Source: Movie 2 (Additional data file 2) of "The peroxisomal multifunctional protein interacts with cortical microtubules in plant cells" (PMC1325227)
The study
MFP is an enzyme of fatty acid β-oxidation in the peroxisome matrix that had been found to bind microtubules in vitro. The authors examine where it is located in plant cells, which parts of it bind microtubules, and how peroxisomes behave relative to cortical microtubules. Earlier work had shown that plant peroxisomes move along actin filaments, which are not labelled here.

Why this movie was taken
It is one of the live recordings of peroxisome movement. It shows part of an onion epidermal cell transiently expressing rice MFP fused to GFP (GFP-MFP), with no drug treatment mentioned. Single greyscale panel, epifluorescence. The one GFP signal reports two structures: the paper identifies bright puncta as peroxisomes and fainter filaments as cortical microtubules. The caption gives 270 images, one every 0.2 s; the file has 300 frames, so exact timing is uncertain. No clock or scale bar is visible in the frames supplied, and no scale is stated.

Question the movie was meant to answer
How do individual peroxisomes move and stop over time, and is there any relation between where they stop and where the microtubules lie?

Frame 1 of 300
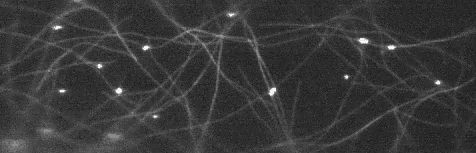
This onion epidermal cell holds its cytoplasm as a thin layer between wall and vacuole, with cortical microtubules lying just under the plasma membrane and peroxisomes sharing the same layer. Peroxisomes carry out fatty acid β-oxidation, and MFP, one of its enzymes, is normally imported into their matrix. Here GFP-MFP is concentrated in about a dozen bright peroxisomes, while a fainter pool decorates the microtubules, consistent with the binding found in vitro. Some of that decoration could reflect overexpression.

Earlier work showed that plant peroxisomes travel along actin, presumably driven by myosin, but actin is unlabelled and its tracks are invisible here. The movie therefore asks whether microtubules influence where peroxisomes pause.

At the start, the microtubules form a loose, crossing network; the brighter strands are probably bundles. Several peroxisomes overlap them: one sits on a strand of the steep central array, and another at the near end of a bright strand in the close-up. The other close-up peroxisome lies beside a thick strand, clear of it but near fainter filaments. In so dense a network some overlap is expected by chance, and one frame cannot separate stationary from moving organelles. The hazy bodies at the lower left probably lie deeper, out of focus.

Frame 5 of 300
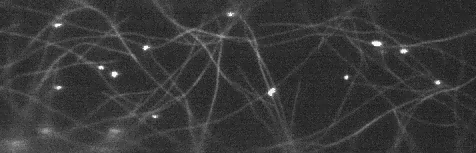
Peroxisomes in this shared cytoplasm behave independently: a few travel while most stay put. The close-up pair moves in the same direction at similar average speed, probably on a shared or parallel actin track. Their steps differ, though: the trailing one nearly halts for one step while the leader continues, then catches up. That argues against both simply drifting in a uniform stream and suits intermittent motor pulling, probably by myosin.

The leader began at the bright microtubule strand but passes beneath it as the strand rises, so its initial contact neither held it nor set its path. The trailing one still runs close to that strand's fainter extension. On the left, another peroxisome moves steadily toward its neighbour, then slows without an obvious microtubule at that point.

The peroxisome on the steep central array stays still, consistent with tethering, but so does one in a sparse area away from obvious strands. The microtubules barely shift, so this is not whole-cell drift.

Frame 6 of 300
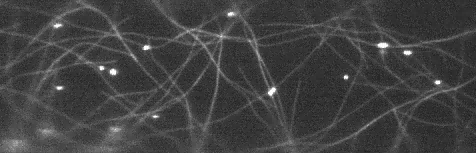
The faster peroxisome transport is now in the trailing member of the close-up pair: it advances about half as far again as the leader in this single step, narrowing the gap between them. This reversal of pace again suits independent, intermittent pulling, probably by myosin on unseen actin, rather than one uniform flow carrying both.

The trailing peroxisome has moved onto the shallow microtubule strand, which emerges from both its ends, close to where a faint filament runs off below. Having moved that far in one step, it shows that crossing onto a microtubule need not stop a peroxisome at once; whether it now pauses there is the more useful test. The leader slips along just beneath the strand's brighter stretch.

On the left, the slowed peroxisome still creeps toward its nearly stationary neighbour. The peroxisome on the steep central array and the isolated one in the sparse area stay put, so pausing occurs both with and without an obvious microtubule.

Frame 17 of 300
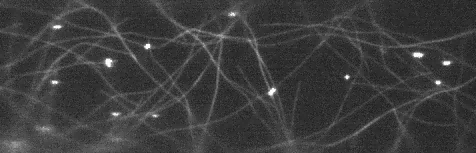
Contact with the shallow microtubule strand does not capture the trailing peroxisome: it runs along the underside, slows briefly near a filament junction, then pulls away into a sparser area. The leader slows mid-interval, letting its companion close in, then speeds away. Their paces stay independent, still consistent with intermittent, probably myosin-driven pulling on actin. The peroxisome ahead of them, beside the thick bundle and on a fainter filament, stays put throughout, as do the central one and the isolated one.

On the left, the bright creeping peroxisome climbs to the free end of a faint microtubule and stops there. Its smaller neighbour, until now nearly still on that filament, slides off it, swings beneath the bright one and then climbs back, so the two end as one unresolved spot. They may be touching or overlapping; fusion is not shown. Leaving a filament after resting on it suits a loose hold at most. Below them, a sharp peroxisome emerges from the haze and slows, probably having risen into focus from deeper cytoplasm.

So microtubule contact alone does not enforce stopping, though it could still stabilise particular pauses.

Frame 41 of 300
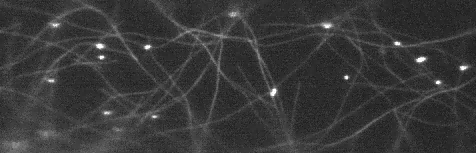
Peroxisomes switch between fast runs, creeping and stalls here, and these changes match microtubule contact poorly. Two newcomers, first hazy and then sharper as they enter the focal plane, cross several microtubules at speed on roughly parallel courses, probably pulled by myosin along unseen actin. One reaches a filament crossing and the other the long strand, but whether either stops is still open.

The earlier travelling pair has slowed: the brighter, trailing member nearly halts in a sparse area, while its partner creeps on, so stopping does not need an obvious strand.

On the left, the unresolved spot separates into two, showing contact or overlap rather than fusion. The brighter member hops to the arched microtubule and lingers there, which fits tethering. The smaller dips below its filament, then recrosses it. Nearby, another peroxisome reverses direction, which uniform flow would not explain.

The central peroxisome keeps its place but pivots more upright, perhaps as two touching organelles held loosely.

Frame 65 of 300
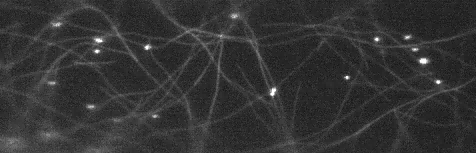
The long microtubule strand gives the first clear arrive-and-stop here. The peroxisome that had raced to it halts where the strand meets a fainter diagonal filament and stays for about 14 frames, nearly three seconds at the captioned rate. Capture by the microtubules fits, but a lapse in probably myosin-driven pulling at an unseen actin junction would look the same.

The newcomer spot at the other filament crossing separates into two organelles that leave at different paces. The leader races along the shallow microtubule strand toward the halted peroxisome, so running beside a microtubule is compatible with fast travel. The two meet and touch, and the newcomer probably slips underneath while the halted one is left just above the strand; both then drift slowly, perhaps from crowding. The follower stalls briefly near a filament branch, then resumes into the gap between strands.

Of the older pair, the smaller has left the field, while the brighter barely moves in its sparse area. On the left, one peroxisome sprints, then halts, and the formerly merged pair creeps upward together, suggesting only loose tethering. The central body now looks two-lobed, supporting two touching peroxisomes held in place.

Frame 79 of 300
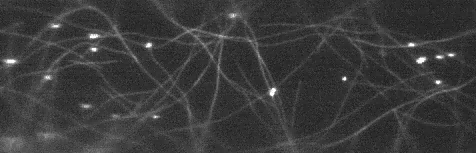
Two peroxisomes meet the same long microtubule strand here with opposite outcomes. The one left above the strand, probably the same organelle that halted on it before, hardly moves at first, then moves down onto it and stays for the last several frames, roughly a second at the captioned rate. Settling on the strand a second time fits capture by the microtubule, although a lapse in motor pulling at that spot would look the same.

Meanwhile the follower from the earlier crossing runs through the strand without stopping, slows as it skirts the large, bright peroxisome, then speeds up again. It is closing on the peroxisome that had been below the strand, which raced ahead and then slowed. Their similar courses suggest a shared or neighbouring actin track, probably with myosin pulling each separately.

The large peroxisome barely shifts in its sparse area, so stopping still needs no obvious strand. Contact therefore seems permissive for pausing, not sufficient. At the left edge, a bright newcomer enters and slows.

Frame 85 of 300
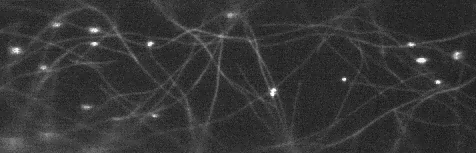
Peroxisomes can pause on a microtubule crossing and then leave it, as one near the left edge now shows. It climbs to where two filaments cross, holds for about four frames (under a second at the captioned rate), slipping back slightly, then hops off above the shallower filament. This fits brief, reversible tethering, but a lapse in probably myosin-driven pulling, or an actin junction at the same spot, would look alike. The bright newcomer beside it, stalled at first, moves inward and upward in uneven steps.

At the right, the peroxisome that settled on the long strand stays there, roughly doubling its observed pause and strengthening the case for retention without proving it. Just below, the follower catches its leader; they line up one above the other, then move onward together as a blurred, unresolved spot. Close contact or overlap is enough to explain this; fusion is not shown. The large peroxisome beside them hardly moves, still clear of any obvious strand.

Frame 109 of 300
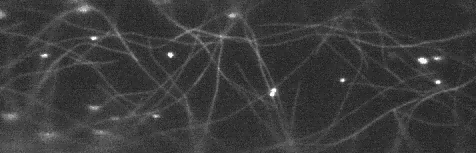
Retention on microtubules proves temporary here. The peroxisome parked on the long strand stays for more than half the interval, shifting slightly along it, which stretches its pause to roughly six seconds at the captioned rate; it then drops off and slips past the stationary large peroxisome. In the left half, another holds on a filament, creeps along it, then turns into the gap below and speeds up. Both fit reversible tethering that renewed pulling, probably by myosin, overcomes, but motors simply re-engaging would look the same.

The peroxisome that hopped off the crossing climbs clear of the sharp strands and stalls for more than three seconds, longer than at the crossing itself. A dim, slightly out-of-focus filament runs through that spot, so this is not a clean case of stopping without a microtubule; unseen actin or ER could also hold it. The bright newcomer beside it turns back and is only partly in view at the field's edge. Two others climb to the crest of the arched microtubule and blur, probably leaving the focal plane.

At the right, the blurred pair briefly shows two lobes before exiting, supporting contact rather than fusion. The central doublet remains parked, and the isolated peroxisome creeps by about its own width before settling again.

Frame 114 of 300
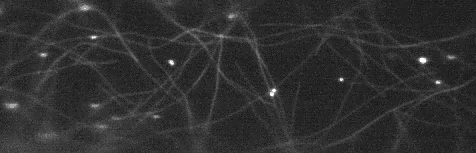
Three widely separated peroxisomes end short runs here, and none clearly stops on a microtubule. The one that slipped past the large peroxisome moves on for two to three frames, then stalls in the open area beyond it. In the left half, the peroxisome that turned into the gap advances through it in even steps, then holds there. Near the left edge, a hazy peroxisome moves upward with shrinking steps, sharpening as it slows, so it probably approaches the focal plane.

All three stop at about the same moment and hold for the last two or three frames, under half a second at the captioned rate. That could be coincidence or a brief shared lapse in transport, but a peroxisome at the lower left keeps creeping, which argues against cell-wide arrest. Lost myosin pulling on unseen actin would explain these halts; dim or out-of-focus microtubules remain possible.

The central doublet, the large peroxisome and the isolated one stay essentially parked.

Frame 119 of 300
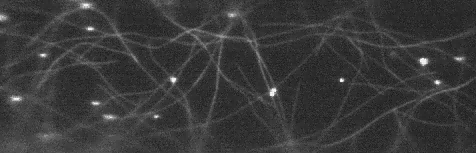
The three halts described in the last note end here, but not together, which weakens the idea of a shared lapse in transport. The peroxisome in the left-half gap restarts first, while the one at the far right and the hazy one near the left edge hold about three more frames, then accelerate. All three paused for roughly a second or less at the captioned rate, as expected if myosin lets go and re-engages on unseen actin.

The gap peroxisome steps toward a junction of several microtubules, its steps shrinking by about a third as it reaches them. That fits drag or incipient tethering, but it has not stopped. Conversely, a peroxisome at rest on the shallow upper-left filament leaves it within a frame or two and moves into the gap above.

At the lower left, the creeping peroxisome sharpens, probably rising into focus, and meets a faint elongated body along a filament. They become one unresolved spot, so contact or overlap, not proven fusion. The central doublet and the isolated peroxisome remain parked.

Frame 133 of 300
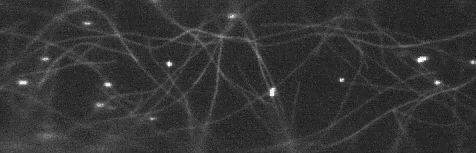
The microtubule junction delays the gap peroxisome but does not keep it. It lingers there for about seven frames, over a second at the captioned rate, rocking down and up as though loosely held, then climbs away into the space above and slows beside a faint filament. This fits weak tethering overcome by renewed, probably myosin-driven pulling, though a switch between unseen actin tracks at the same spot would look alike.

The unresolved spot at the lower left separates within a few frames, so that meeting was overlap or contact, not fusion. The bright peroxisome climbs quickly to the end of a shallow microtubule, then creeps past it, while the faint body stays behind and its nearby companion barely moves. Near the left edge, another peroxisome also climbs, then slows without obvious microtubule contact.

The peroxisome on the arch crest fades and leaves the view. The central doublet and the isolated peroxisome stay parked, still on and off microtubules respectively.

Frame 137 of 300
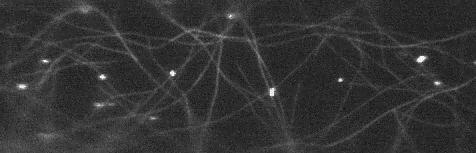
Peroxisomes change speed and direction here with little sign that microtubules dictate it. The gap peroxisome reverses: it drops back toward the junction it had left, fastest mid-interval, then takes ever shorter steps as it reaches a crossing of faint filaments. That repeat slowing strengthens the case for loose tethering at this site, but it has been there only a frame or two, and an unseen actin junction could act alike.

The bright peroxisome that had crept past the end of the shallow microtubule does the opposite. It gathers speed up along the line of another faint filament, so filament overlap again permits travel, probably by myosin on neighbouring actin. Above it, another peroxisome accelerates onto the arch crest, dimming and blurring as it probably leaves the focal plane.

The faint body with its companion, the large peroxisome, the central doublet and the isolated one barely move, while two near the left edge sink slightly, so this is not whole-cell streaming.

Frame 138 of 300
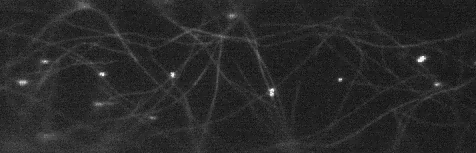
Transport in this cell remains individual: in this single step, the brighter peroxisome at the far left reverses its slight sinking and moves upward, while its close neighbour just above stays put. The nearby microtubules keep their layout, so the cortex is not carrying it, and it starts clear of any distinct strand. Myosin re-engaging on unseen actin is the likeliest cause, and a small local flow less so.

To its right, the peroxisome below the arched microtubules climbs a similar distance, still in line with the faint filament that descends toward it. Lying along a microtubule again does not prevent movement, although actin nearby probably supplies the track.

The gap peroxisome drops a little farther among the crossing filaments rather than halting, so the suggested tethering at that site remains unproven. The central doublet, the isolated peroxisome and the large one hold their places, on and off visible microtubules alike.

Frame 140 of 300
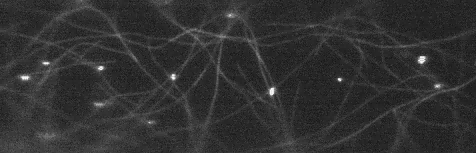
Three peroxisomes are travelling in different directions, so transport is still individual rather than carried by a common flow. The brighter far-left one keeps climbing at an even pace toward the faint leftward extension of the arched microtubule, so the reversal in the last note was a real change of course. Its upper neighbour sinks slightly, and the gap between them narrows. The peroxisome below the arch takes a longer second step as it nears the arch's right-hand end: approaching this microtubule does not slow it, as expected if myosin pulls it along unseen actin. A faint peroxisome lower down, still before, moves down and outward.

The gap peroxisome drops once more into the filament crossing, then rebounds about half as far. This repeats the rocking at the earlier junction and fits a loose tether, though two opposing steps could equally reflect motors on different actin tracks.

The central doublet, large and isolated peroxisomes stay parked.

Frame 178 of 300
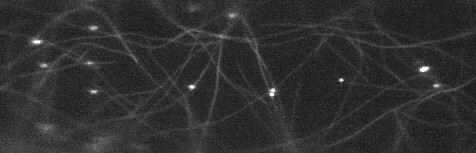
The gap peroxisome shows a long, loose stay at a filament crossing. It rocks over a few of its own widths for about 25 to 30 frames, roughly five to six seconds at the captioned rate, then escapes down and to the right and reaches the free lower end of another microtubule. That fits a slack, reversible tether, although myosin disengaging and re-engaging on unseen actin remains possible.

The microtubules themselves are changing length. Near the isolated peroxisome one filament shortens, losing more than half its visible length, as a depolymerising microtubule would. Another has extended until its tip lies beside that peroxisome, which therefore no longer counts as clearly off microtubules. The growth did not stop it: it was already parked there.

On the left, the brighter peroxisome climbs beside its neighbour, slows, then pulls away while the neighbour stays put, so close contact did not bind them. The one that passed the arch's end crosses further filaments quickly, then creeps near the shallow upper microtubule. Another comes into view below and climbs to a shallow filament.

The central doublet pivots and resolves into two lobes, supporting two touching peroxisomes held at one site.

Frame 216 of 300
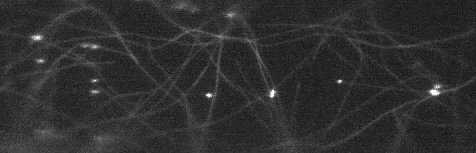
Several peroxisomes on the left now follow one another up much the same route, crossing microtubules rather than tracking along them, which points to a shared track, probably actin. The first climbs to the arch crest and blurs out, as others did there. The second stalls on the shallow filament below it. The third climbs steadily and halts beside the second, so crowding could also stop them. Two more follow from below.

The large peroxisome, long parked in its sparse area, is released: it backs off, turns down and forward, and speeds beneath its stationary small neighbour onto the thick microtubule bundle. Whether it stays there is open, and contact is not fusion.

The gap peroxisome moves briefly off its new microtubule end, returns to almost the same spot, and holds for about four seconds at the captioned rate. It then leaves and halts just short of the next steep microtubule. Returning to the tip strengthens the case for a loose tether, though an actin junction could act alike, and the latest halt begins beside the microtubule rather than on it.

The filament that was shortening near the isolated peroxisome has almost vanished, with no response from the peroxisome. The central doublet also stays parked.

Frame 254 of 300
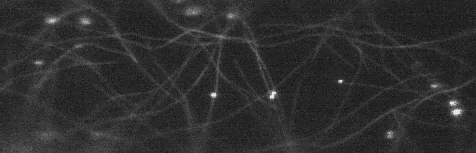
The thick microtubule bundle delays the large peroxisome but does not keep it, answering the question left open in the last note. It slides to the bundle's lower edge within about three frames, lingers there close enough to touch for about three seconds at the captioned rate, then creeps away into open cytoplasm, while its small neighbour stays above. A newcomer reaches the same bundle from below, runs along it for several frames with little loss of speed, leaves on the side it came from, catches the large one and touches it. Microtubule contact therefore again permits travel. The two are then seen one above the other, so contact is enough and fusion is not shown. Below the bundle, a blurred peroxisome appears near faint filaments and barely moves.

The gap peroxisome moves onto the steep microtubule and stays almost exactly there for about 25 frames, five seconds at the captioned rate. With less rocking than before, this is a strong case for tethering, though disengaged myosin would look alike.

At the left, most of the queued peroxisomes continue upward past the shallow filament, blurring near the arch, while the dim one that stalled first stays on that filament. The far-left bright one joins the climb late after a long pause. The central doublet and the isolated peroxisome stay parked.

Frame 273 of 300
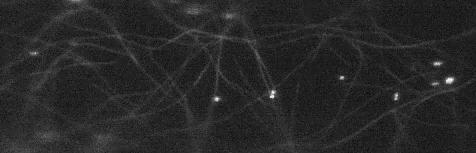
The thick microtubule bundle acts as no barrier here: three peroxisomes cross it and stall only once they are past it. The newcomer leaves the large peroxisome first, confirming contact without fusion, crosses the bundle and passes the stationary small one. The large peroxisome reverses its earlier retreat and follows, and the blurred one below sharpens, probably rising into focus, and crosses farther along. All three slow markedly within about 13 frames, then hold beyond the bundle, two of them well clear of any visible strand. Similar courses suit myosin pulling on parallel unseen actin; the stalls could reflect crowding, an actin or ER junction, or dim microtubules.

The gap peroxisome again does the opposite, staying on the steep microtubule for almost nine seconds in all at the captioned rate, then slipping slightly down and to its other flank, as a loose tether would allow. At the arch, the bright far-left peroxisome and the queued spot ahead of it converge and leave the view upward, while the dim one stays on the shallow filament. The central doublet pivots in place, while the isolated peroxisome shifts only slightly.

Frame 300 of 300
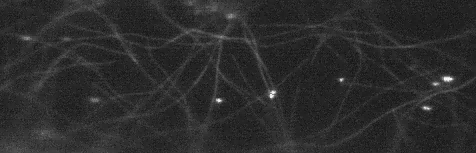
Peroxisomes end the recording as they began, pausing and travelling independently, with microtubules at most favouring some pauses. At the thick bundle, one of the three recently stalled peroxisomes, two-lobed here, heads back. It moves fastest as it crosses the bundle, then slows beneath it and turns to lie nearly along its new course, as expected if myosin pulls it on unseen actin. Another first hesitates, then runs off outward, blurs and is lost from view. The brightest one and its small neighbour barely move beside the bundle.

The gap peroxisome makes only small wobbles against its steep microtubule, extending its hold to roughly fourteen seconds at the captioned rate. This is the best case for a loose tether, though persistently disengaged motors could look alike.

At the far left, a peroxisome climbs quickly to a faint shallow filament and stays about 18 frames. Lower down, a hazy one waits, then climbs abruptly and sharpens, so it probably rises toward focus. The central doublet only rocks, and the isolated peroxisome remains parked beside the tip of a faint microtubule. Yet the stalls beyond the bundle began clear of visible strands, so contact appears neither sufficient nor necessary for stopping.

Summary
This cell moves its peroxisomes, sites of fatty acid β-oxidation, one by one through a thin cytoplasmic layer shared with cortical microtubules. Earlier work identified actin as the track; myosin is the probable motor, but neither is visible here. The microtubule network largely kept its layout for about a minute (roughly 54–60 s, given the timing uncertainty), although some ends changed length: one filament retracted almost completely (mostly frames 125–225) and a few others slowly extended, at least ten times more slowly than the fastest peroxisome runs. Meanwhile peroxisomes ran, crept, stalled and reversed. In the first few seconds, a travelling pair changed pace independently and passed along microtubules. One peroxisome then halted on the long strand for nearly three seconds (frames 42–56); probably the same one settled there again for about six seconds (73–102), then left. From about 24 s, another rocked at filament junctions, loitered at one for five to six seconds within frames 139–169, held at a microtubule tip, then reached a steep microtubule and stayed for roughly fourteen seconds at the captioned rate, through the end. Late in the movie, several peroxisomes crossed the thick bundle without being retained. The central doublet stayed parked throughout. Meetings that were followed to separation proved to be contact or overlap, not fusion.

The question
The movie answers partly. It clearly shows intermittent, individual movement, with pauses from under a second to the whole recording. Some stops coincide with microtubules: the long strand, filament crossings (119–169), a microtubule tip (177–206) and the steep microtubule (229–300). But peroxisomes also crossed or ran along microtubules without stopping (5–17, 65–79, 231–238, 254–263) and stalled clear of visible ones (far right, 111–116; beyond the thick bundle, about 264–275). Overall, pauses of travelling peroxisomes lay on or touching a microtubule in 43% of 58 episodes, against 39% for random points nearby (95% range 26–52%) and 39% of fast-moving positions. The movie therefore shows no general enrichment of pauses on microtubules, although a modest effect, or one at a few sites, would be missed; sites always hidden under parked peroxisomes could not be scored. In the paper's oryzalin movie no filaments are visible, yet peroxisomes pause for a similar share of the time (about two thirds in each, one cell each, scales unknown). Contact is thus not sufficient and appears unnecessary. The "isolated" peroxisome is a counterexample only early on: a growing microtubule tip later lies beside it. Loose tethering of particular peroxisomes remains plausible but unproven.

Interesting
1. The central doublet pivots at a fixed site and repeatedly resolves into two lobes. It could be two tethered peroxisomes or one dividing. The persistent hold is certain; its cause is not. Bleaching one lobe would test matrix continuity, and depolymerising microtubules would test the anchor.

2. Several left-hand peroxisomes follow one another up a similar route and blur near the arch (178–273), while a dim one stays on a shallow filament they all pass. This suggests a shared actin track, and that the same microtubule holds one organelle but not others. I am fairly confident of the route, less of the track. Actin co-labelling with fast three-dimensional imaging, plus actin disruption, would test it.

3. The gap peroxisome rocks at a junction, returns to a microtubule end it had left (178–206), then stays on the steep microtubule. A compliant tether, perhaps through MFP on the peroxisome surface, is possible, though MFP is normally a matrix enzyme and overexpression could create the link. In tobacco-relative leaf cells, an artificial microtubule anchor on peroxisomes lengthened their pauses by almost 50% [PMC13680970], so a real link could act this way. My confidence is moderate for confinement, low for MFP. Comparing dwell times with an independent peroxisome marker, at low MFP expression and with a microtubule-binding-deficient MFP, would test this.

